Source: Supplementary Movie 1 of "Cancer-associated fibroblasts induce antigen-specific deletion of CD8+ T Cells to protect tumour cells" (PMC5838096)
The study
The authors work with cancer-associated fibroblasts (CAFs) isolated from mouse lung tumours and grown in culture. They ask how these stromal cells deal with material from their surroundings, such as dead tumour cells and the model antigen ovalbumin, and how they affect CD8+ T cells.

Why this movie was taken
It is live imaging of CAFs cultured together with dead and dying tumour cells. CAFs are labelled with a Cell Tracker dye (red). Tumour cells carry GFP (green) and were killed with puromycin before being added to the CAFs; the movie legend does not say which tumour line was used. There is one panel, a two-colour overlay described as confocal live imaging, taken on a Leica DMi8 microscope with an environmental chamber. Images were taken every 10 min over 24 h (144 frames); no clock is printed. Scale bar 55 µm.

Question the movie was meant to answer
How, if at all, do the CAFs behave towards dead and dying tumour cells near them, and what happens to the green material over time?

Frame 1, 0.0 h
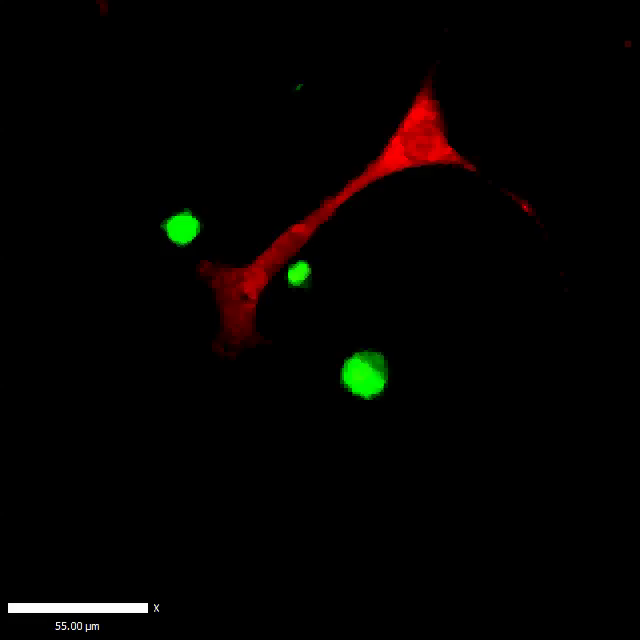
A cancer-associated fibroblast is a contractile, migratory stromal cell that extends its leading edge by actin assembly, grips the substrate through adhesions and pulls its body along. Fibroblasts are best known for remodelling matrix, but in other settings they can also engulf dying cells as non-professional phagocytes (PMC5712531), using receptors for "eat-me" signals such as exposed phosphatidylserine, then acidify and digest the cargo in lysosomes. The experiment asks whether CAFs do this with tumour cells killed by puromycin, which aborts protein synthesis. GFP follows the tumour material, though its fading alone could mean digestion, acid quenching, leakage or bleaching.

At the start, the CAF material appears well spread and polarised. A thick cell body, with a dimmer oval that is probably the nucleus, sends a long process toward a broad, thin lamella with ruffled corners, and a fine process trails from the opposite side. This could be one long CAF or two lying end to end, since no boundary is visible and the lamella shows no clear nucleus of its own. The tumour cells are rounded and unattached in shape, about 9 to 19 µm across. They still hold GFP, so their contents have not fully leaked; the smallest may be a shrunken cell or a fragment. The largest already has a dense GFP part about 13 µm across beside a dimmer sector. Two lie within about 8 µm of the CAF, the largest nearly 40 µm away. No contact is evident and the CAF contains no visible GFP, so uptake has not visibly begun.

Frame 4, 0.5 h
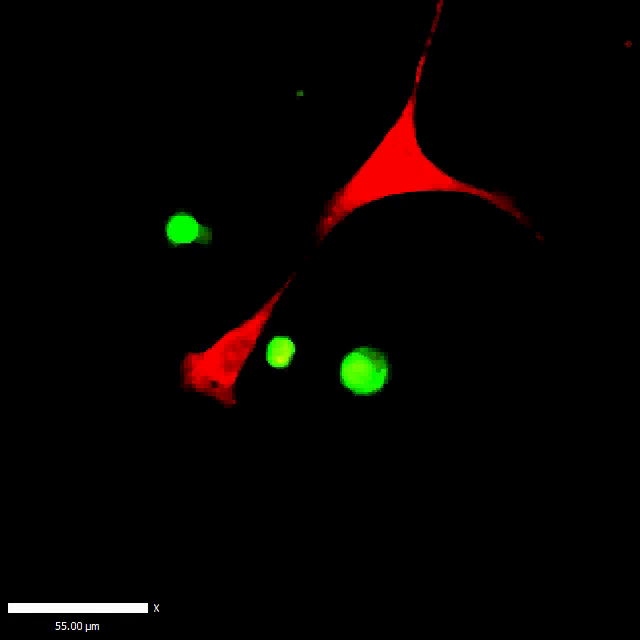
The fibroblasts are pulling apart and migrating, which shows that the CAF material is probably two cells lying end to end. By 0.2 h a gap separates them. They come close again at 0.3 h, then the lower cell, with a dim oval that is probably its own nucleus, moves off behind a ruffled front, its rear drawn into a thin tail. This fits actomyosin contraction against adhesions that release slowly.

The smallest tumour cell shifts about 30 µm, most of it in the first 10-minute step, while the other two hardly move. General drift therefore cannot explain it. It is probably loose and carried by local flow; towing through a thin or out-of-focus CAF membrane is possible, but the visible gap to the CAF varies between about 1 and 8 µm and no contact holds. The GFP body lies outside the visible CAF. Some Cell Tracker signal now overlaps it, but a trace also appears in the distant large cell, so this does not prove wrapping.

The third tumour cell shows a dim bulge at 0.5 h, possibly a bleb.

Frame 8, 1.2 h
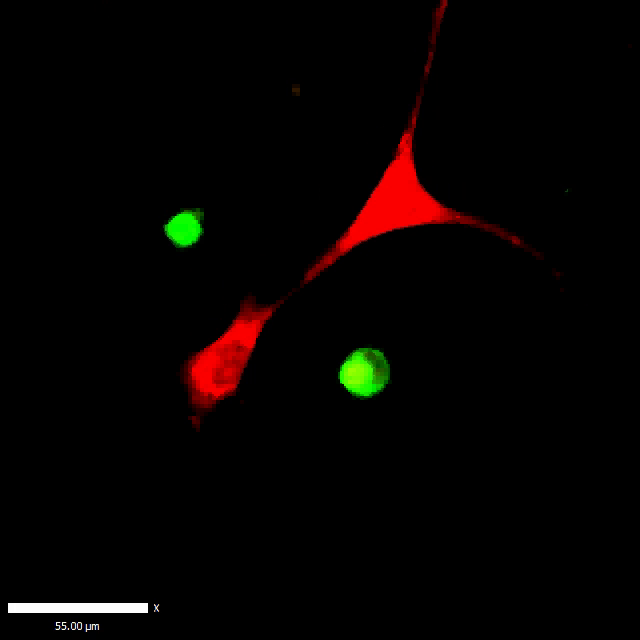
The smallest tumour cell leaves the CAF instead of being eaten. It moves about 10 µm by 0.7 h, then roughly 35 and 25 µm in successive 10-minute steps, passing beyond a CAF that stays nearly in place. By 1.2 h it has gone, without entering either CAF and leaving no GFP inside them. It is probably loose and carried by medium flow, then lost from the field or focal plane; active crawling is less likely but not excluded. Proximity alone has not produced stable capture.

The fibroblasts meanwhile reconnect. The upper CAF extends a process toward its neighbour, a thin bridge spans the gap by about 1.0 h, and its body advances about 12 µm, probably pulled by actomyosin. The lower CAF reshapes its ruffled front and puts out a short protrusion near the bridge.

The large tumour cell stays put with a dim GFP sector beside its dense part, perhaps a swollen bleb or a vacuole; the third cell's bulge comes and goes.

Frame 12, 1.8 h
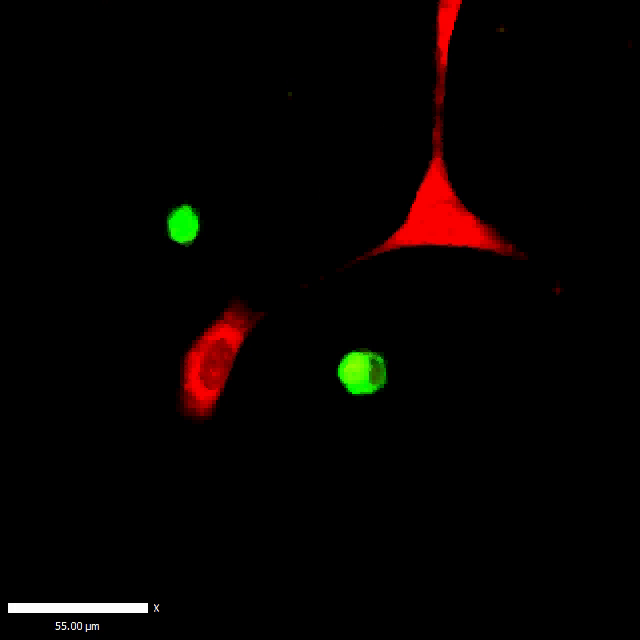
The upper CAF moves away from its neighbour and stretches their contact into a strand at the limit of detection. The bridge thins and breaks into faint remnants from about 1.5 h, so by 1.8 h it may have parted or may only be too thin to see, while the cell body shifts roughly 15 to 20 µm away. The opposite process shortens and thickens into the body, consistent with actomyosin pulling the cell toward an anchored process as the rear adhesions release. Cell Tracker-labelled cytoplasm also thickens along the process toward the field edge, either from this CAF or from another one joined to it.

The lower CAF stays put, keeps a thin fan toward the gap and withdraws its far tip. Its dim oval is now distinct, strengthening its identity as the nucleus.

The large tumour cell's dim sector is now a pocket enclosed by a GFP rim, so it looks like a vacuole or another GFP-poor compartment inside the cell. Both tumour cells remain untouched, and neither CAF contains visible GFP.

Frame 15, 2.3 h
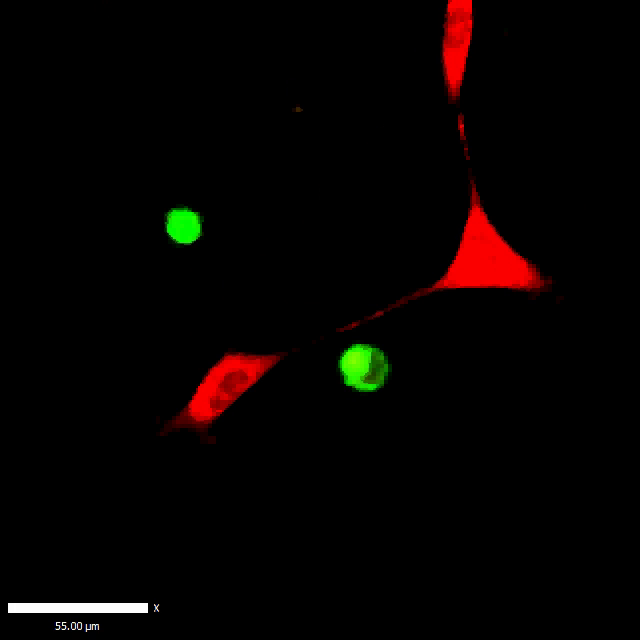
The fibroblasts are still connected while they move apart. By 2.2 h a thin, beaded Cell Tracker thread spans most of the gap, and by 2.3 h it is straight and more visible, as expected if a retained membrane tether is under tension, although it could have re-formed. The lower CAF withdraws its upper fan, turns along this axis mostly in the last 10 minutes and spreads thin protrusions at its far end, probably redistributing contraction between adhesions.

The upper CAF's body moves about 20 to 25 µm away from the field edge, thinning its other process. That process evidently leads to a third CAF, now showing its own probable nucleus.

This migration sweeps the thread to within roughly 10 µm of the large tumour cell, without visible contact. That cell's GFP-poor pocket appears larger, possibly through vacuole swelling or rotation. Neither tumour cell is engulfed, and no CAF contains visible GFP.

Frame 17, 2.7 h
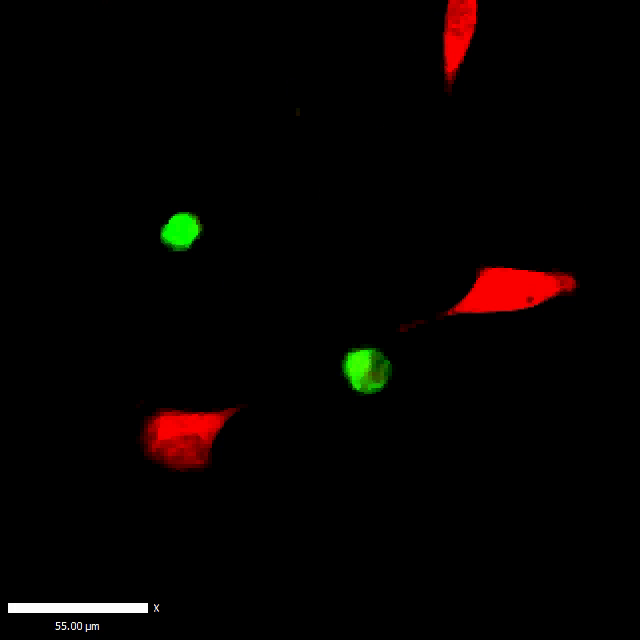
The fibroblasts lose their visible links and migrate apart. By 2.5 h the thread to the third CAF has gone and the one between the upper and lower CAFs is reduced to a short tail, probably because traction snapped or retracted them; strands too thin to detect could remain, as happened earlier. Freed of its upper anchor, the upper CAF collapses from a triangle into a spindle and advances about 10 µm at its front. The lower CAF moves almost 30 µm the opposite way, spreading a broad, thin front and drawing its rear into a short tail.

A dye-free void about 3 µm across appears at the upper CAF's front at 2.5 h, then lies several micrometres farther back and looks smaller. This fits a macropinosome, a gulp of medium closed off by ruffles, although a membrane fold is possible. It holds no visible GFP.

Both tumour cells remain in place and untouched, so these CAFs are not visibly homing to them.

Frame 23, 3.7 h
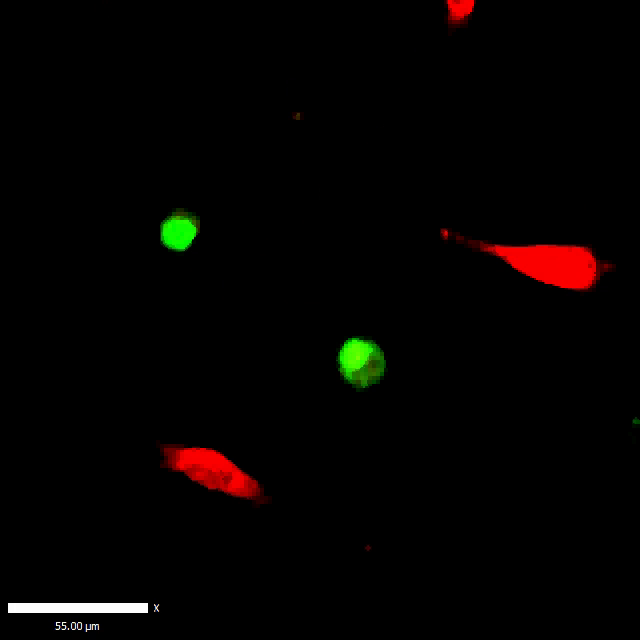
The fibroblasts are repolarising, each exchanging one axis of traction for another. The lower CAF extends a thin, beaded process toward the large tumour cell at 3.0 h, but it stops more than 20 µm short and is gone 10 minutes later. A competing protrusion on another side takes over, and the cell stretches into a spindle, then pulls in its rear by roughly 25 µm in the last step, probably as adhesions there fail under actomyosin tension.

The upper CAF withdraws its tail near the same tumour cell and anchors a new process on a different side. That process briefly thickens and flares at 3.4 h, yet the body continues away from it. The third CAF draws back until only its tip remains at the field edge.

The upper CAF's void lingers near its advancing margin, opening into a notch at times, so a membrane fold now seems likelier than a macropinosome.

Both tumour cells remain in place and uneaten, the larger still with its GFP-poor region, so the process may have been undirected probing.

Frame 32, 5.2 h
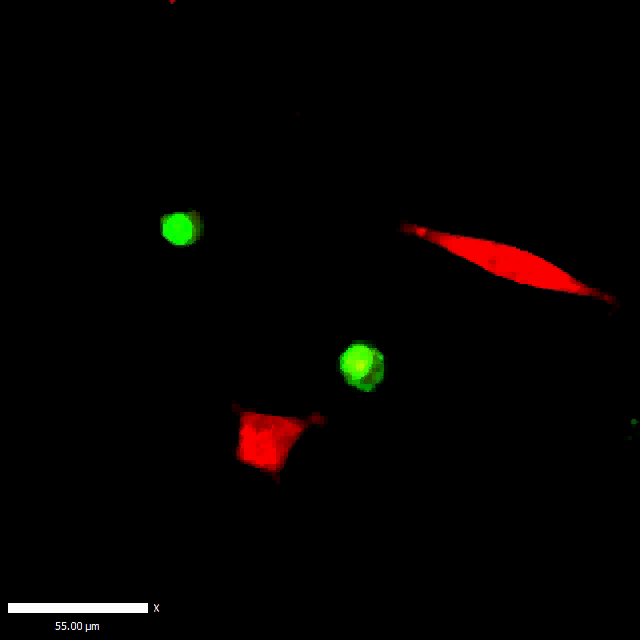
The lower CAF lets go of most of its grip, rounds up and then respreads closer to the large tumour cell. It is still a spindle with a visible nuclear oval at 4.4 h, but a compact ball about 18 µm across by 4.7 h, its centre shifted roughly 15 µm. Its adhesions probably failed at both ends under actomyosin tension. Mitotic rounding can look similar, but the cell flattens again by 5.2 h without visible division. It now puts out several corner protrusions, the longest pointing toward the tumour cell but still about 15 µm short. Spreading in several directions does not yet show targeting.

The upper CAF reverses: its blunt front narrows into a second process, the opposite process extends, and the body moves back about 14 µm, so both ends now probably share traction.

The smaller tumour cell's dim bulge keeps changing sides, suggesting rocking or successive blebs. Another GFP cell appears at the field edge for a single frame at 4.9 h, so unattached tumour cells are still being carried through the medium. Both resident tumour cells retain GFP and remain uneaten.

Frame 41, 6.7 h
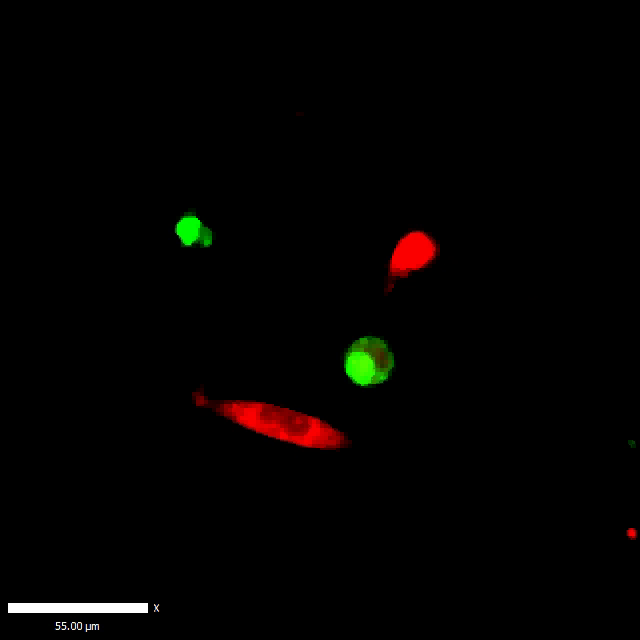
The upper CAF abruptly loses one of its two anchors and springs toward the other, becoming the second fibroblast here to round up. It holds a spindle about 90 µm long until 6.4 h, probing with one tip that flares and retracts, then by 6.7 h it is a teardrop about 18 µm across, its body some 40 µm away. Rear adhesions probably failed under stored actomyosin tension. Its short tail points toward the large tumour cell but stops nearly 20 µm short.

The lower CAF instead rebuilds polarity, changing from a many-cornered cell into a spindle about 60 µm long. Its new front passes the large tumour cell at a distance of about 15 to 20 µm, so nothing yet shows the CAF responding to it.

The smaller tumour cell throws out lobes on different sides at 6.2 h. Between 6.5 and 6.7 h its body drops from about 14 to 13 µm across, its bright part shrinks from about 12 to 9 µm, and a distinct dim lobe appears, as if it shed part of its contents into a bleb, although a focus change could contribute. In the large cell a dense GFP part about 11 µm across sits beside a dim compartment with faint Cell Tracker signal, perhaps leaked dye or signal overlap. Neither has been engulfed.

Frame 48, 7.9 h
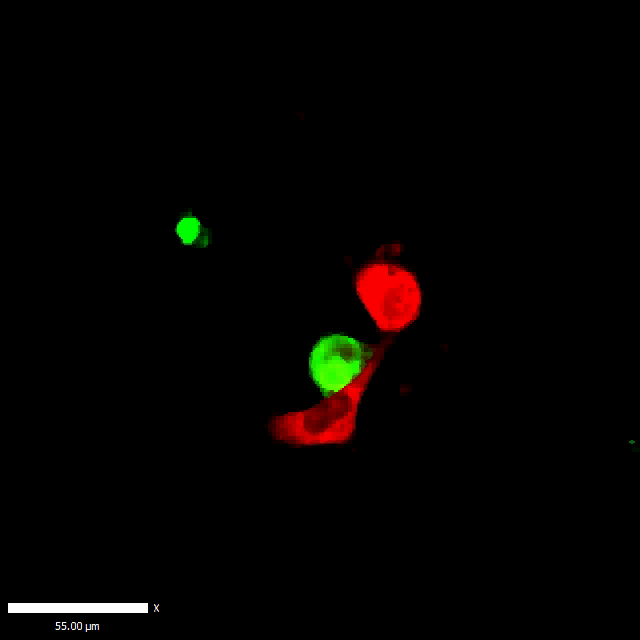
The lower CAF makes the first sustained contact with the large tumour cell, and the tumour cell enlarges against it. The CAF abruptly contracts from a spindle into a compact body beneath it at 7.0 h, probably because its far adhesions failed, then respreads to touch it by 7.2 h and lays an arm against its flank by 7.4 h. The arm stays there and lengthens past it toward the upper CAF by 7.9 h. The tumour cell, nearly stationary until 7.0 h, shifts about 13 µm once contacted, so the CAF is probably pushing or dragging it. This could be adhesion before engulfment, but the CAF hugs only one side and shows no clear internal GFP.

From 7.4 to 7.9 h the tumour cell's outline grows from about 18 to 22 µm across, with GFP across most of it and a smaller GFP-poor pocket. Swelling, flattening against the CAF or substrate, rotation or a focus change could explain this; spreading would mean that the cell is not yet dead.

The upper CAF throws out lobes, stays spherical from 7.4 to 7.7 h, then enlarges and shows a probable nucleus by 7.9 h. No division is visible, which favours detachment and respreading.

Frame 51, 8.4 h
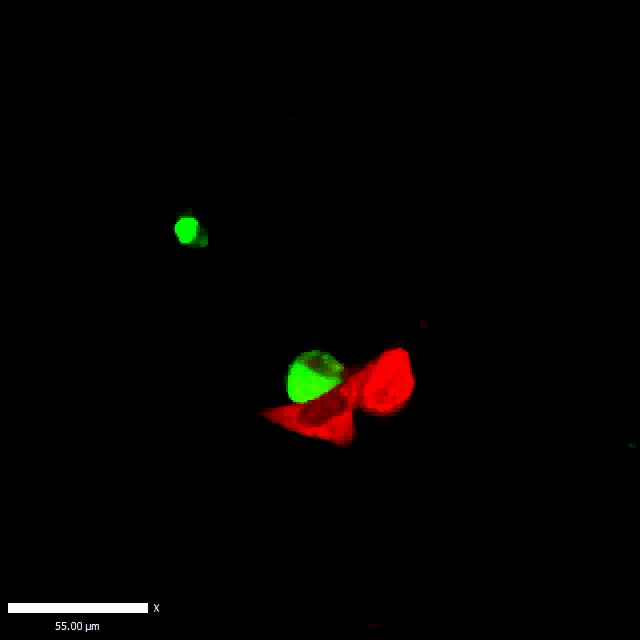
The two CAFs come together beside the large tumour cell. The upper CAF's respreading at 7.9 h did not last: by 8.1 h it is a ball about 18 µm across, displaced roughly 25 µm and joined by a narrow neck to the lower CAF's arm. Weak adhesions probably gave way while actomyosin tension through this contact reeled it in, although its own contraction could suffice. The arm then shortens and thickens, and by 8.4 h the upper CAF has enlarged against its neighbour.

The lower CAF keeps its nucleus nearly in place and tapers its far end into a point. Its contact with the tumour cell broadens into a flattened interface, as expected if adhesion or compression deforms a soft corpse. The tumour cell shifts about 10 µm, and its GFP now concentrates on the CAF side beside an enlarged GFP-poor compartment; swelling or rotation could explain this. It remains outside both CAFs, which show no clear internal GFP, so this is sustained attachment without visible engulfment.

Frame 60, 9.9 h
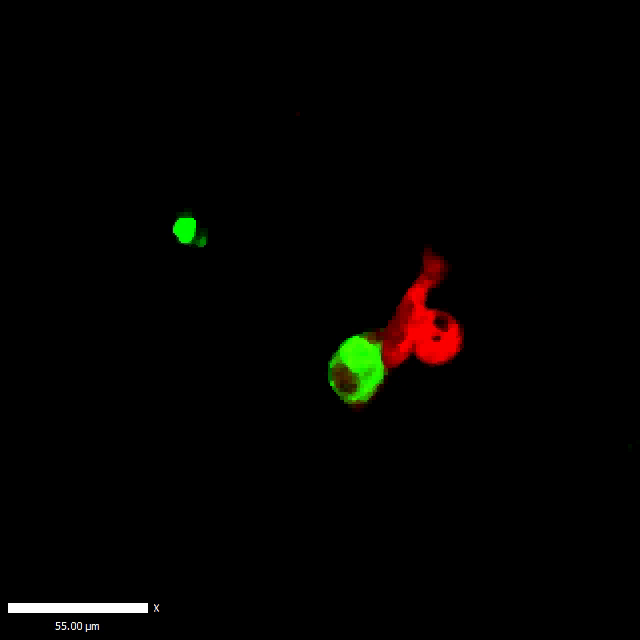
The lower CAF now holds the large tumour cell firmly enough to roll and haul it, probably through adhesion receptors linked to contractile actin. The corpse shifts about 9 µm by 8.7 h, slips back as the CAFs stretch at 9.4 h, then advances again as they contract, while the untouched smaller tumour cell stays put. Its GFP-poor pocket moves from the upper side to the lower left, so rotation explains much of the earlier GFP redistribution. Faint Cell Tracker signal at the corpse's edges by 9.9 h could be a thin CAF sheet creeping around it, an early phagocytic cup, but bulk GFP stays outside both CAFs.

The CAFs align side by side into a spindle about 80 µm long by 9.4 h, then lose their lower anchorage. The lower CAF's nucleus slides past the corpse, and the upper CAF rounds up again beside it by 9.9 h. The upper CAF gains dye-free voids up to about 6 µm across, probably vacuoles or macropinosomes, with no visible GFP.

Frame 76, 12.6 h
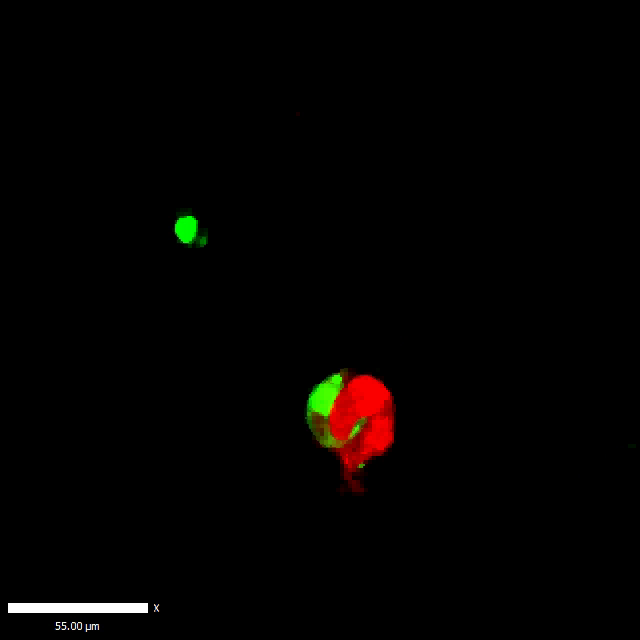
The large GFP body is being worked over along its whole length, and it no longer behaves like a passive corpse. From about 27 µm it stretches into a tapered spindle some 45 µm long by 10.7 h, in line with the CAFs. Cell Tracker marks its far tip and, by 11.2 h, its flank, so the lower CAF has probably spread a thin arm along it and pulls through its adhesions. The dying tumour cell could instead still be alive and spreading, or the GFP could already lie partly inside a flattened CAF. The GFP-poor oval could be a nucleus, but proteins as small as GFP normally pass nuclear pores (PMC2817886), so a vacuole still fits an untagged reporter better. The rounded upper CAF drops out of view beside its neighbour at about 10.2 h and by 11.1 h a CAF body with the same kind of void lies against the tumour cell, so the two CAFs have probably changed places.

By 11.7 h a dense GFP mass about 12 µm across stands out again from a dimmer, mottled region. This cell had a dense part of that size while it was round, so the mass is probably retained and not newly formed. Cell Tracker in the dimmer region has roughly doubled since first contact, from dye transfer or overlapping CAF. Between 12.3 and 12.4 h the chain collapses from about 95 to 50 µm, probably as its upper anchorage fails. GFP now forms a crescent against the CAFs, with a sliver between their lobes and a speck near the tail; overlap could mimic uptake. The untouched tumour cell is unchanged.

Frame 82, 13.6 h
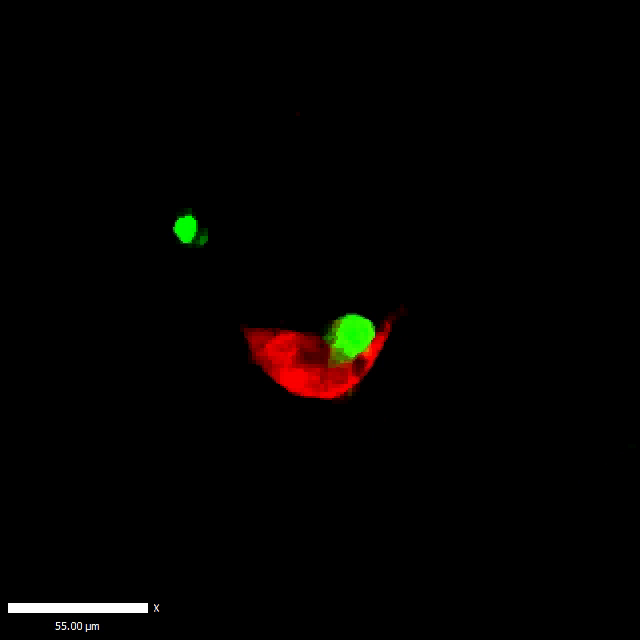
The paired CAFs re-anchor and carry the large GFP body with them, while its thin GFP extensions come and go around them. From 12.8 to 13.3 h GFP reaches around the upper CAF, as a film between the CAF lobes, a strip on the far flank and a bead at the tip. The strip shrinks by 13.4 h, and by 13.6 h visible GFP is mostly one rounded mass about 17 µm across. Minutes are too short for digestion, so these extensions retracted, slid under the CAFs or left the focal plane; the frames do not separate these. Such changing strips fit a cell that is still contractile, with soft material stretched and released by the CAFs as the alternative.

The CAFs spread a new sideways protrusion, then lose the lower tip as the assembly shifts about 14 µm in the last step. They now form a crescent, probably slung between two adhesions, cradling but not enclosing the mass. A dye-free void about 5 µm wide persists beside it without visible GFP.

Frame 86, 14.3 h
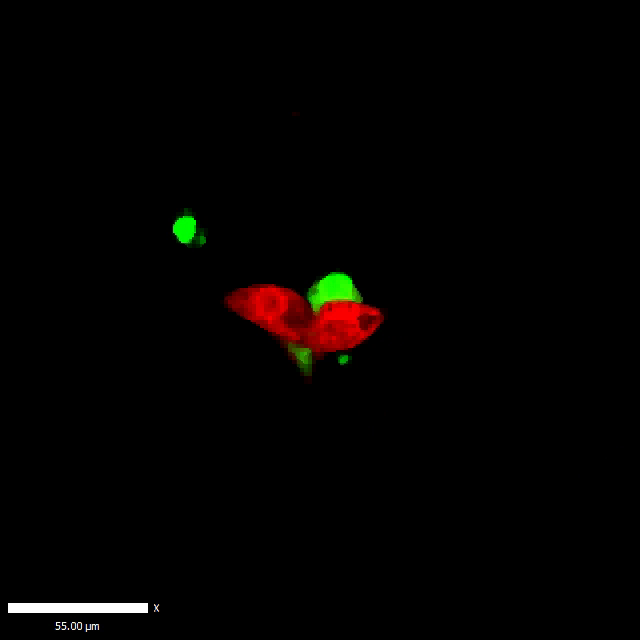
The paired CAFs lose their far grip on one side and fold around the GFP body without swallowing it. The slender arm beside it shortens between 13.8 and 13.9 h into a blunt lobe, probably as its adhesions fail under actomyosin tension, and the crescent becomes a V. The GFP mass moves about 18 µm with the CAFs and ends as a dome flattened against this lobe, fitting adhesion and compression, though part could be hidden by overlap.

GFP also shows on the opposite side of the CAFs, so not all of it had retracted. At 13.9 h a faint streak runs between the lobes toward a tail carrying both labels, while a bead about 4 µm across at the flank stands clear of the CAFs by 14.3 h. A thin tumour-cell extension probably runs between or beneath the CAFs. The bead could be its tip, joined by a strand too faint to see, or a fragment pinched off. The void shows a passing GFP trace at 13.8 h but none later, so lasting uptake is not shown.

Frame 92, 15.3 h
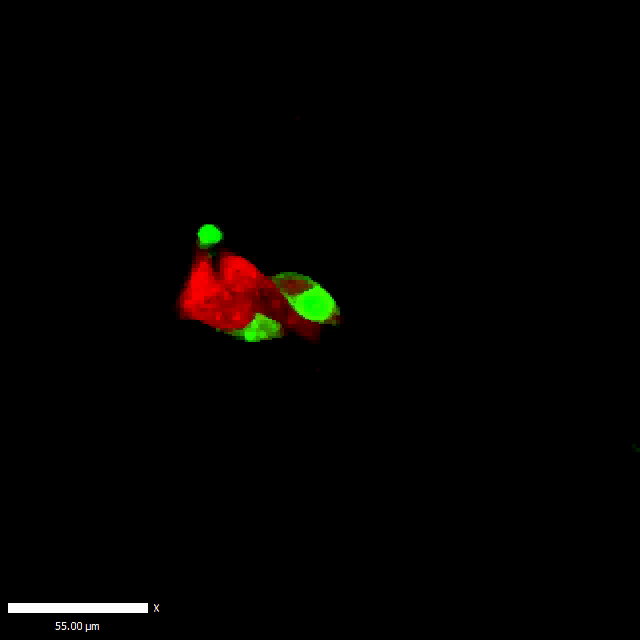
The paired CAFs switch their direction of traction and make the first contact with the smaller tumour cell. One CAF first stretches away from it, then a detached-looking arc of Cell Tracker at 14.9 h probably marks a thin ruffled front on the opposite side. By 15.1 h this CAF has slid past its partner and begun withdrawing its rear, as expected when front adhesions win over rear ones. The tumour cell, nearly stationary for 15 h, shifts about 12 µm in that same step and sits at a CAF process by 15.3 h, probably tugged by adhesion.

The flank GFP bead joins a continuous strip at 14.6 h, so it is probably the tip of an extension and not a shed fragment. The strip then shortens into a mottled mass against the CAFs, with no bead visible.

The large GFP body again shows a GFP-rimmed pocket with faint Cell Tracker inside; a vacuole with leaked dye, an overlapping CAF sheet or a nucleus remain possible. Its dense mass persists, and engulfment is not evident.

